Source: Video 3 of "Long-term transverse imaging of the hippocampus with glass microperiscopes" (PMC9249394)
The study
The authors implant a small glass microperiscope (a right-angle prism on a glass base, with a mirrored hypotenuse) into the mouse hippocampus, so that a two-photon microscope can view its transverse plane in awake, head-fixed mice. They use it to image dendritic spines and neuronal activity in subfields CA1, CA3 and dentate gyrus (DG).

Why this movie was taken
It is an example of functional imaging in DG; a companion movie covers CA1. The mouse is an Slc17a7-GCaMP6s transgenic, with the calcium indicator GCaMP6s in excitatory neurons (brighter when calcium rises). Single greyscale panel, no labels, clock or scale bar. In the paper's calcium imaging, excitation was at 920 nm through a 16x/0.8 NA objective, with frames collected at 20 Hz and stored at 10 Hz after averaging pairs; fields were 829 or 415 µm wide. The field size, playback speed, any further averaging and the animal's behaviour in this clip are not stated.

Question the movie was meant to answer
What does GCaMP6s fluorescence in DG look like over time when imaged through the microperiscope, and does it change in individual cells or processes?

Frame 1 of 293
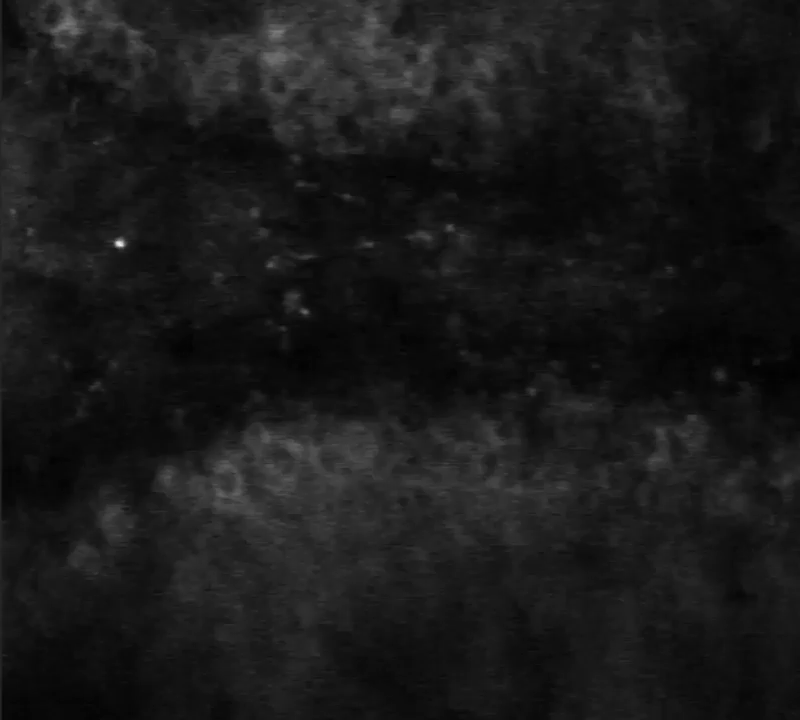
The dentate gyrus receives entorhinal input on granule cell dendrites in the molecular layer, and the granule cells pass it on through mossy fibres that cross the hilus to CA3. Mossy cells in the hilus feed excitation back to granule cells, while local inhibition, largely unlabelled here, helps hold firing down. From other work, granule cells fire sparsely, and this is thought to help separate similar experiences.

GCaMP6s reports calcium that enters excitatory neurons, mainly during spiking; its signal rises over a few hundred milliseconds and decays over a second or more, so bursts show better than single spikes. The recording asks whether individual cells or processes brighten independently.

At this moment the population looks mostly quiet. Somata form two bands, probably the two granule cell blades, separated by a darker zone that is probably hilus. Several cells in the lower band appear as dim rings because the indicator fills cytoplasm and is largely excluded from the nucleus, a sign of healthy expression. The haze beyond that band is probably dendritic neuropil. Small bright spots in the presumed hilus, one far brighter than the rest, could be active boutons or dendrites cut in cross-section, but steady autofluorescent material would look the same in one frame; only changes over time can separate them.

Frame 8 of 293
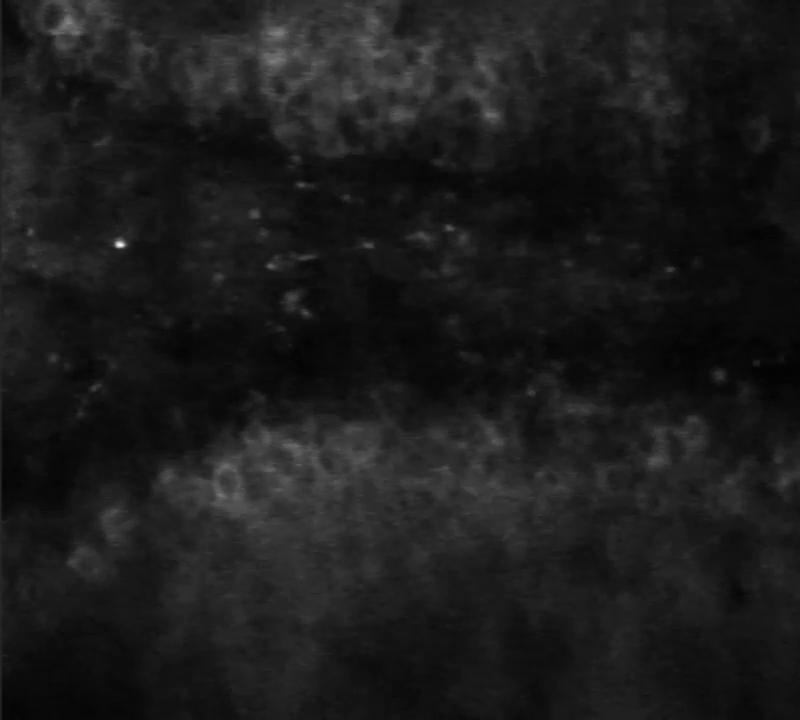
The granule cell population stays mostly quiet, with no shared calcium rise in either presumed blade. The best candidate for an individual response is a small patch at the hilar edge of the upper blade, which is brighter by frame 5 and about half again as bright by frame 8. Calcium entering one granule cell during a short burst could do this, since GCaMP6s outlasts the spikes. However, nuclei and cytoplasmic rims also become crisper in several separate cells, including the ring-shaped cell near the end of the lower blade. A slight shift in imaging depth, as brain motion in an awake mouse can cause, would explain those rims and perhaps part of the patch.

The presumed dendritic haze below the lower blade brightens only slightly, along with the rest of the field, so it gives no sign of a separate dendritic response. The brightest hilar spot holds steady, which leans toward autofluorescent material rather than an active bouton, although the interval is short.

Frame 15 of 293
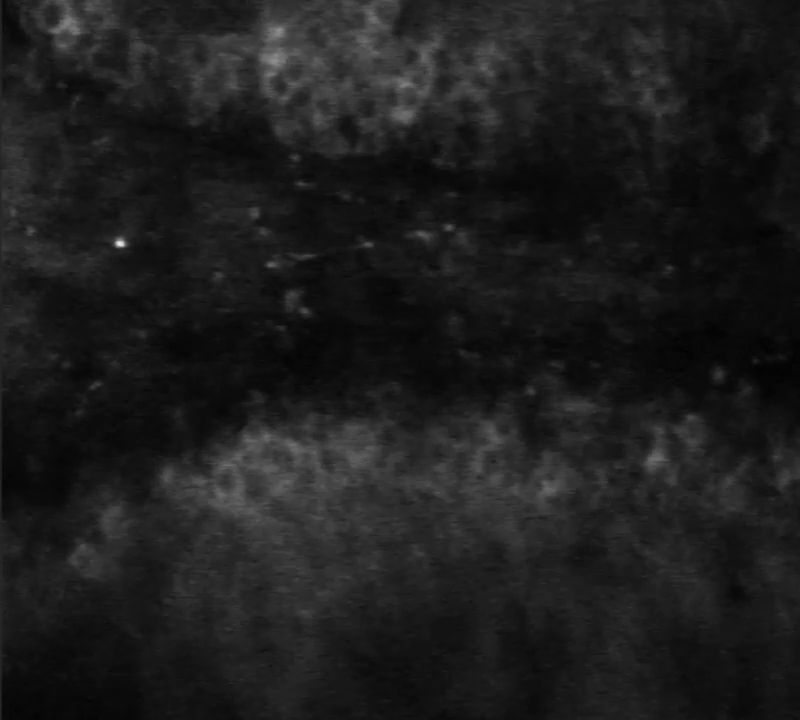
One granule cell in the lower blade may have fired a brief burst, but tissue motion remains a strong competing explanation. Beside the ring-shaped cell noted earlier, a neighbour's cytoplasmic rim brightens from frame 9, stands out as a crescent at frames 10 and 11, and fades by frame 13 while most surrounding somata change little. Confinement to one cell favours calcium entry. If these are consecutive 10 Hz frames, though, the fade is quick for GCaMP6s; frame averaging or faster playback would remove that objection.

By frame 15 the optical plane has probably shifted: nuclei in the upper blade stand out more sharply, the original ring softens, and a thin hilar process, perhaps an axon or dendrite, now joins spots that looked separate. The earlier upper-blade patch has faded, so it remains ambiguous. Two small patches farther along the lower blade brighten only at the end, too late to judge. The brightest hilar spot stays steady, further favouring autofluorescence.

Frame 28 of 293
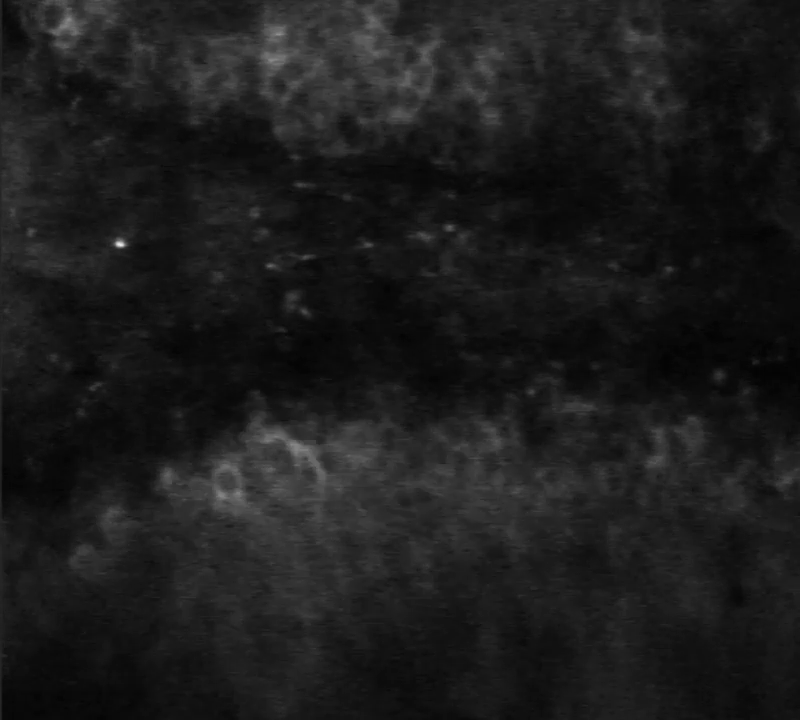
A neurite running through the lower blade is the clearest candidate yet for calcium entry into one process. A thin line toward the molecular layer is faint at frames 24 and 26, then by frame 28 a continuous arc brightens from the hilar edge of the cell layer, past several somata, toward the presumed dendrites. That course and length suit a granule cell's proximal dendrite, where back-propagating spikes or synaptic input could raise calcium. The earlier crescent lay nearby and may have been part of this process rather than a soma's rim.

Motion could still explain it: the neighbouring ring-shaped cell sharpens at the same time, as if the plane moved into both, although the hilar spots keep their focus and the two could also be active together.

The brighter of the two late patches farther along the lower blade persists to frame 17, then fades. The upper-blade patch first seen at frames 5 to 8 brightens again, more strongly, at frames 23 and 24 and is near baseline by frame 27, so one granule cell has probably responded twice. No blade-wide rise appears.

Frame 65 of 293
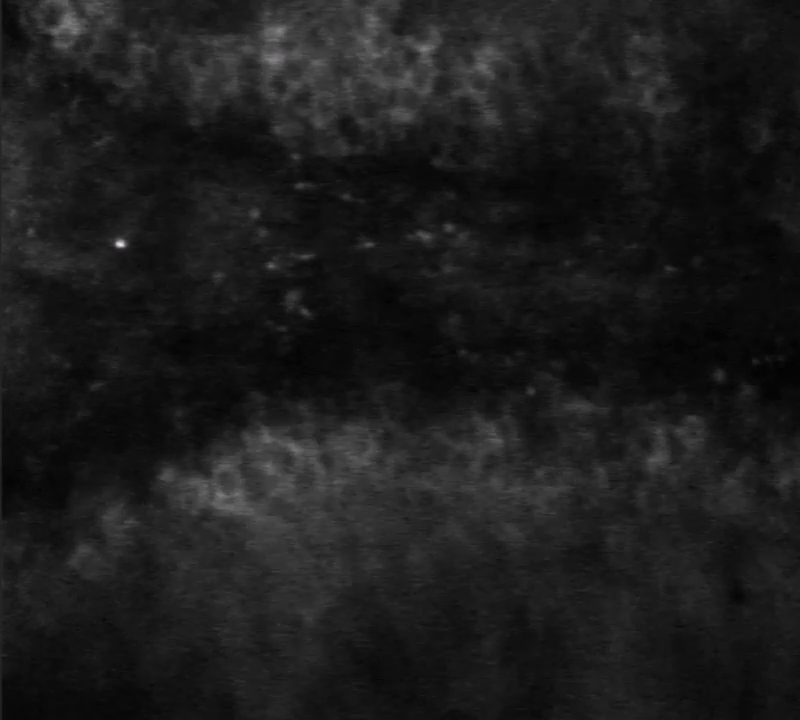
Granule cells in both blades fire brief, separate bursts, so the population is sparse but far from silent. In the lower blade, the neurite's calcium rise is strongest at frames 29 and 30 and gone by frame 34, while hilar structures hold the same focus; calcium now explains the arc better than motion. In the upper blade, a soma at the hilar edge fills at frames 30 to 33, with a dendrite lit across the cell layer, and another cell's rim and short proximal dendrite brighten at frames 45 to 47. A cell in the cluster at one end of the blade then gives the largest rise, more than doubling its signal around frame 56 and returning to baseline by about frame 60. At frames 59 to 63 the hilar-edge patch seen at frame 24 brightens again, now joined by its soma and a long dendrite. That dendrite takes a different course from the one at frame 32, so the two somata are probably neighbours.

Bursts that open voltage-gated channels, followed by pumping and buffering of calcium, would produce these rises and falls. Synaptic input or back-propagating spikes could load the dendrites, although such spikes weaken strongly along granule cell dendrites in rat slices (PMC5896953). At frames 63 to 65 the cytoplasm beside the ring-shaped cell also brightens, too recently to judge. Neither blade rises as a whole. The brightest hilar spot wavers by about a fifth, so small shifts in focus continue.

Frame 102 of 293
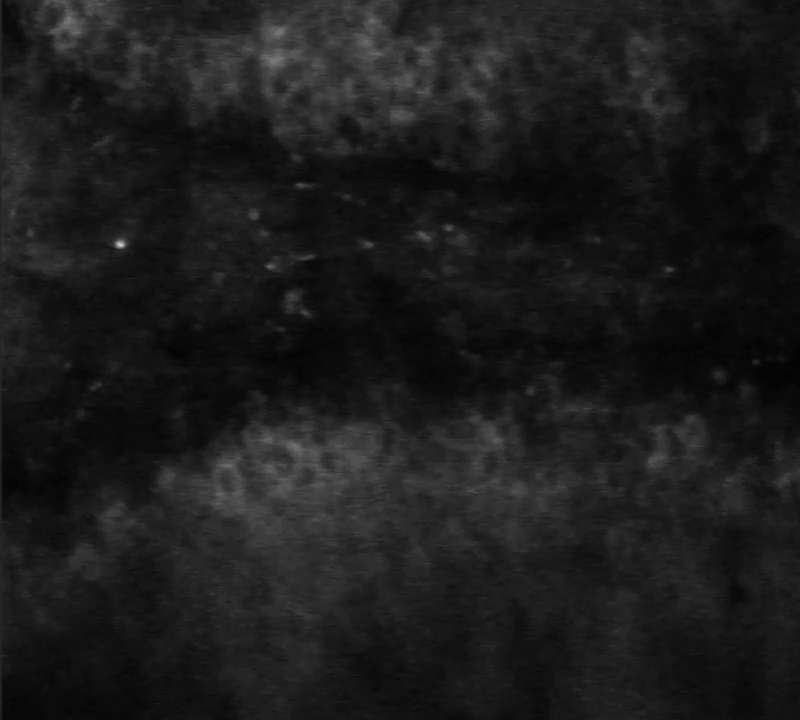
A granule cell farther along the lower blade gives the best candidate for a single-cell response in this interval. Its compact patch is slightly raised at frame 90, clearly brightest at frames 95 to 97 and mostly faded by frame 98, while neighbouring somata change far less. A short burst that opens voltage-gated calcium channels, followed by pumping and buffering of that calcium, would produce this local rise and fall. A fainter patch on its molecular-layer side rises with it. The same pair rose together around frames 15 to 17, so the same cell, or the same two neighbours, has probably fired again. Some upper-blade rims also sharpen at frame 96 and the brightest hilar spot dims, so a plane shift may contribute.

The brightening around the ring-shaped cell at frame 65 is gone by frame 71, and its rim then softens and sharpens without a sustained rise, more like motion than activity. The thin hilar process likewise comes and goes, supporting the earlier suspicion of plane shifts. Both blades otherwise stay near baseline, consistent with sparse firing.

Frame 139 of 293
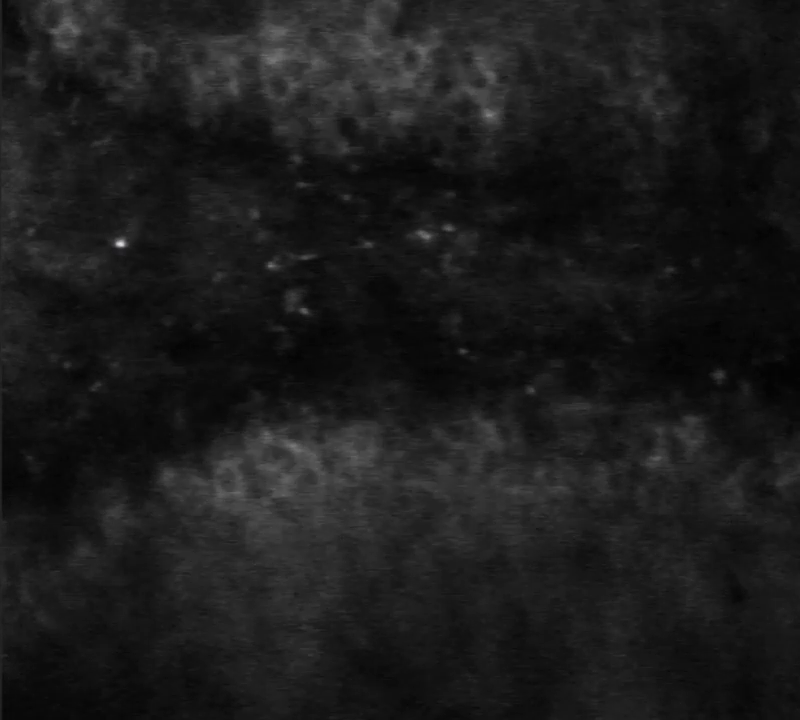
Granule cells in the upper blade appear to take turns, with three separate sites brightening one after another while their neighbours stay near baseline. A patch close to the hilar edge is strongest around frames 108 and 109, rises again more weakly around frame 116 and fades by about frame 121; a site deeper in the cell layer peaks at frames 126 and 127 and is mostly dim again by frame 130; and another hilar-edge patch, faint at frame 133, is bright at frame 139. Brief bursts in different cells, each admitting calcium that is then cleared, fit this staggered pattern, perhaps because inhibition lets few cells fire at once. The frame 127 response is the most convincing, since surrounding nuclei and rims change little.

The last site is the one that lit up with its soma and dendrite at frames 59 to 63, so it probably belongs to a granule cell that fires repeatedly. This response is less secure, because by frame 139 nuclei sharpen across the upper blade and several hilar spots become crisper together, so the plane has probably begun to shift. The lower-blade arc has not lit up again, which fits a single calcium event there.

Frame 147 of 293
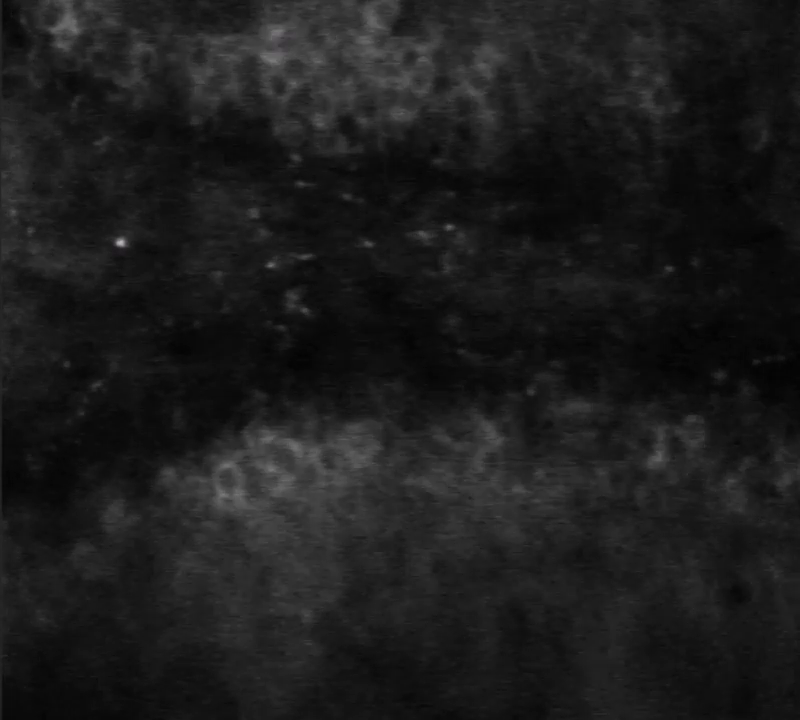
Two upper-blade granule cells probably had calcium rises in succession. The hilar-edge patch noted at frame 139 is still bright at frame 140 and largely gone by frame 142. Meanwhile the deeper site that responded at frame 127 rises again from frame 140, is strongest around frames 141 to 143 and falls back toward its surroundings by frames 146 and 147. Its rise, nearly half above baseline, exceeds the slight brightening of nearby rims, which favours a second burst in the same cell over motion.

The hilus tells a different story. Several separate bright spots brighten together to frame 141 and then dim between frames 143 and 147, while the ring-shaped cell sharpens and a beaded process, probably an axon with boutons, becomes visible near the end of the lower blade. Structures leaving and entering focus together point to a plane shift and its return rather than shared synaptic activity. The brightest hilar spot follows the same course, losing about a quarter of its brightness between frames 141 and 147. Its signal therefore depends on focus, and its earlier steadiness says less about autofluorescence than I thought.

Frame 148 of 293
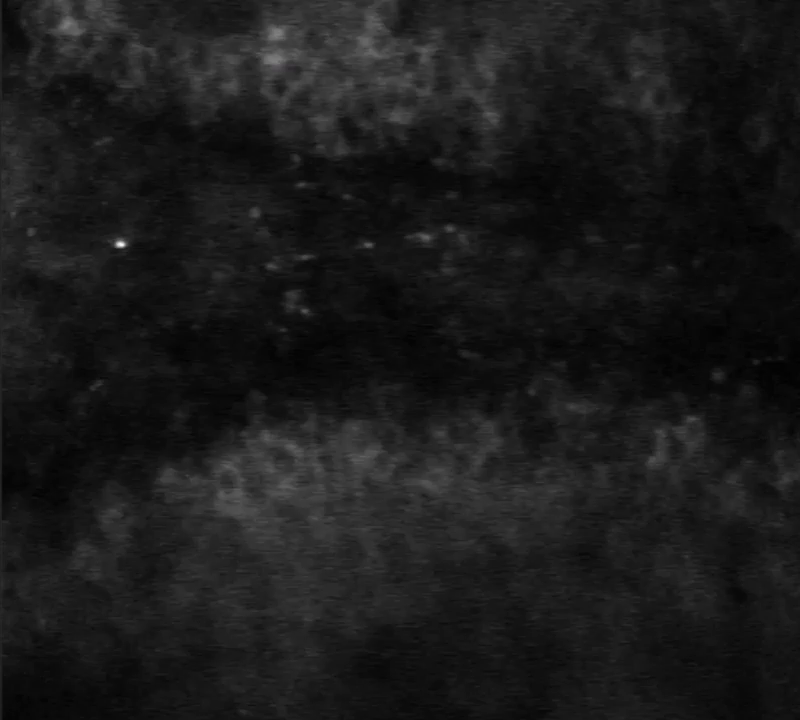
The granule cells cannot be compared directly across this step, because the recording is probably not continuous here. Neighbouring frames share image noise throughout the clip, as smoothing over time would cause, but frames 147 and 148 share none, so two stretches of recording have probably been joined with an unknown gap.

The ring-shaped cell's softer rim, the blurred neighbours in the lower blade and the loss of most beads of the presumed axon therefore tell us neither how fast calcium clears nor how fast the tissue moves. Two neighbouring upper-blade patches, one of them the deep site that responded at frames 127 and 142, look slightly brighter and more compact, but a difference across a gap is not a response.

The same somata, blades and hilar spots remain in place, so the view has returned to the same cells at nearly the same depth. Both blades are again mostly near baseline, and cells can be followed onward from here.

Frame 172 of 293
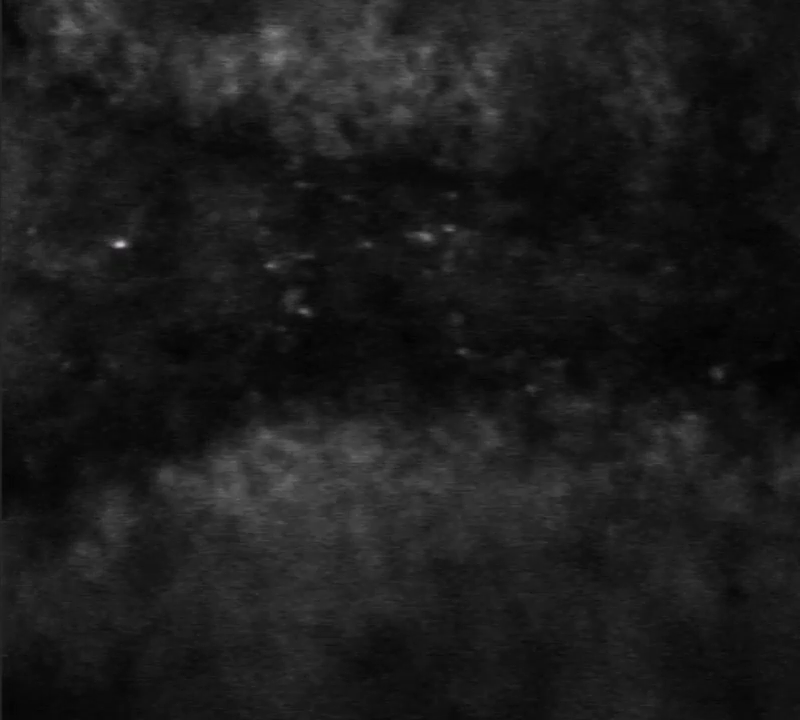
Granule cells in the upper blade again respond briefly and at different times, while both blades stay near baseline overall. An elongated cell near one margin of the blade lights up at frames 155 to 159, about doubling its signal at frame 157, together with thin processes reaching toward the molecular layer. Somata farther along the blade brighten around frame 158. A cell in the cluster at the opposite end follows at frames 164 to 167, and the pair of neighbouring patches noted at frame 148 rises at frames 167 to 169. Hilar spots keep their focus through frame 170, so separate bursts explain these rises better than motion. One cell's cytoplasm on both sides of its nucleus, or two adjacent cells, could produce the pair. One of its patches is the deep site that rose at frames 127 and 142, so firing here is recurrent.

The final change is probably motion. By frame 172 the ring-shaped cells blur, the thin hilar process and the beads near the end of the lower blade fade, and other hilar spots sharpen. Opposite changes among separate structures suggest a new depth, not a shared change in synaptic activity, and they make the end of the patches' fade hard to read as calcium clearance.

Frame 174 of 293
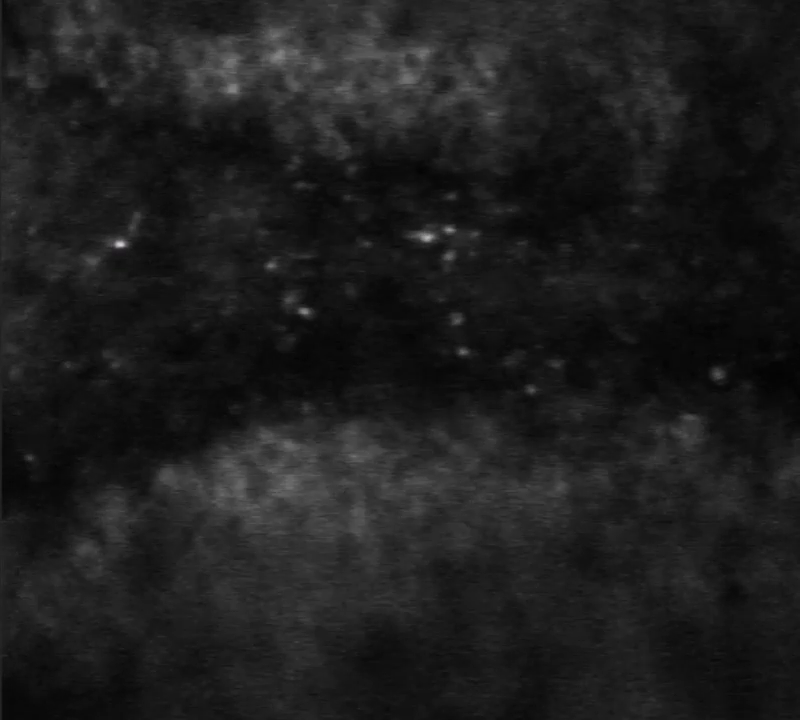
The tissue is probably moving away from its usual imaging depth, with no clear population response. From frame 172 through 174 many hilar spots become progressively brighter and more compact, while others fade, as does the thin process that links several of them. The ring-shaped cells of the lower blade blur further, and a partly different set of nuclei and rims emerges in the upper blade. Several of the spots that gain now also brightened around frame 141, so this looks like a larger shift in the same direction. Synchronous calcium entry into hilar boutons or dendrites could brighten spots, but it would not exchange one set of granule cell outlines for another.

A small patch at the hilar edge of the upper blade is brightest at frame 174. It also rose with the hilar spots around frame 141, so a change of depth explains it better than a granule cell burst.

The brightest hilar spot dims slightly, flattens and now lies in line with a thin process that emerges on either side of it. I leaned too far toward autofluorescence: this spot could be a varicosity or a dendritic segment with steady indicator signal, although chance overlap remains possible.

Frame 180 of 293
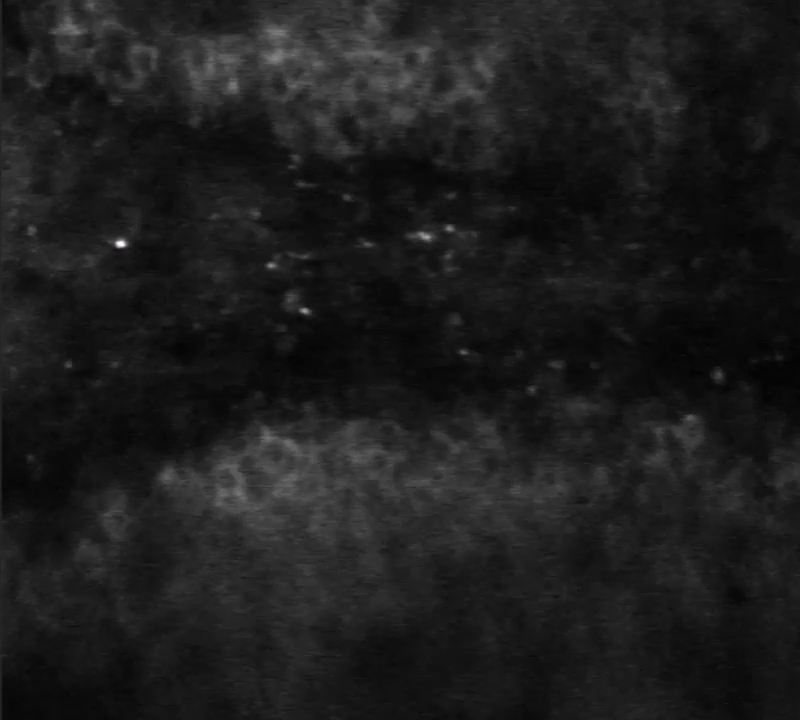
The granule cells show no clear new firing; the tissue is most likely displaced in depth and then returning. The view differs most from the usual one at frame 175 and remains displaced through frame 177. From frames 178 to 180 cytoplasmic rims sharpen around dark nuclei in many cells at once, including the ring-shaped cell and its neighbours and a cluster at one end of the upper blade. Shared calcium entry would brighten these cells, but here nuclear borders sharpen without a broad rise in signal. Several round hilar spots dim meanwhile as finer beads and short neurite segments become crisper, again favouring a change of depth.

The hilar-edge patch from frame 174 persists and then softens as focus changes, so it cannot be read as a burst and its decay.

The thin process flanking the brightest hilar spot disappears by frame 180, yet the spot stays bright and compact. That weakens my varicosity suggestion: chance overlap with autofluorescent material is again plausible, though a thicker labelled structure could also stay visible.

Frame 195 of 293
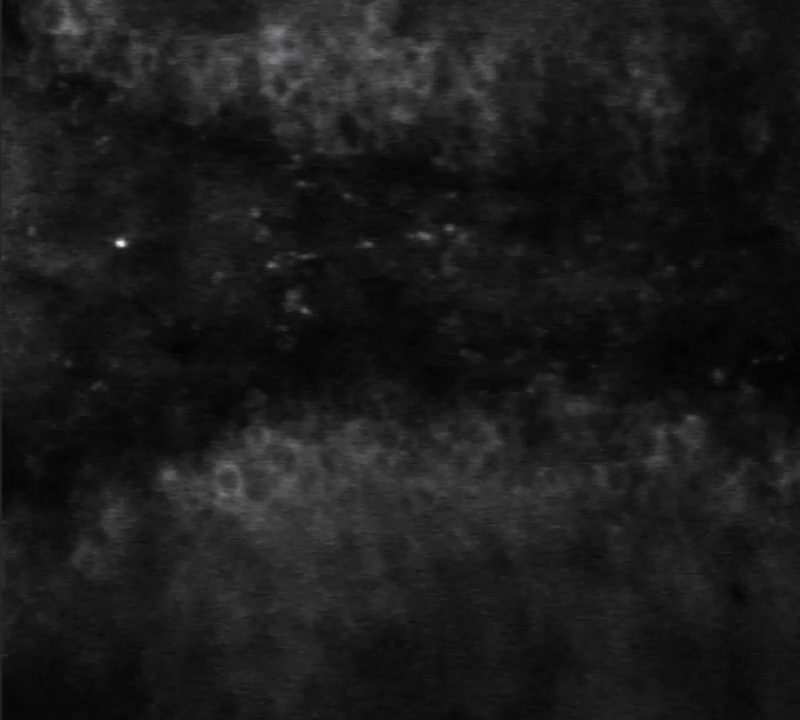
Individual granule cells fire one after another, giving clear evidence for sparse, independent activity. A soma at the hilar edge of the upper blade is dim at frame 180, bright at frames 183 to 185, and back near baseline by frame 187, while nearby nuclei and hilar spots change little. A burst opening voltage-gated calcium channels explains this better than motion. In the lower blade, the rim between the two ring-shaped cells brightens at frames 184 to 187, by more than half at its peak, which fits a brief response in one of them.

At frames 188 to 192 an elongated upper-blade cell lights up with thin processes reaching toward the molecular layer. It is the cell that responded at frame 157, now brighter, so calcium has probably risen again in both its soma and proximal dendrites, as back-propagating spikes or synaptic input would cause. Another upper-blade cell's rim, the one that lit at frames 45 to 47, rises around frame 192. Such rapid fades suit GCaMP6s only if the clip is averaged or sped up, so fast decay alone is weaker grounds for doubting earlier responses.

By frame 195 the smaller ring of the lower blade is sharp as its larger neighbour softens, and some hilar spots fade gradually, probably a slow depth drift.

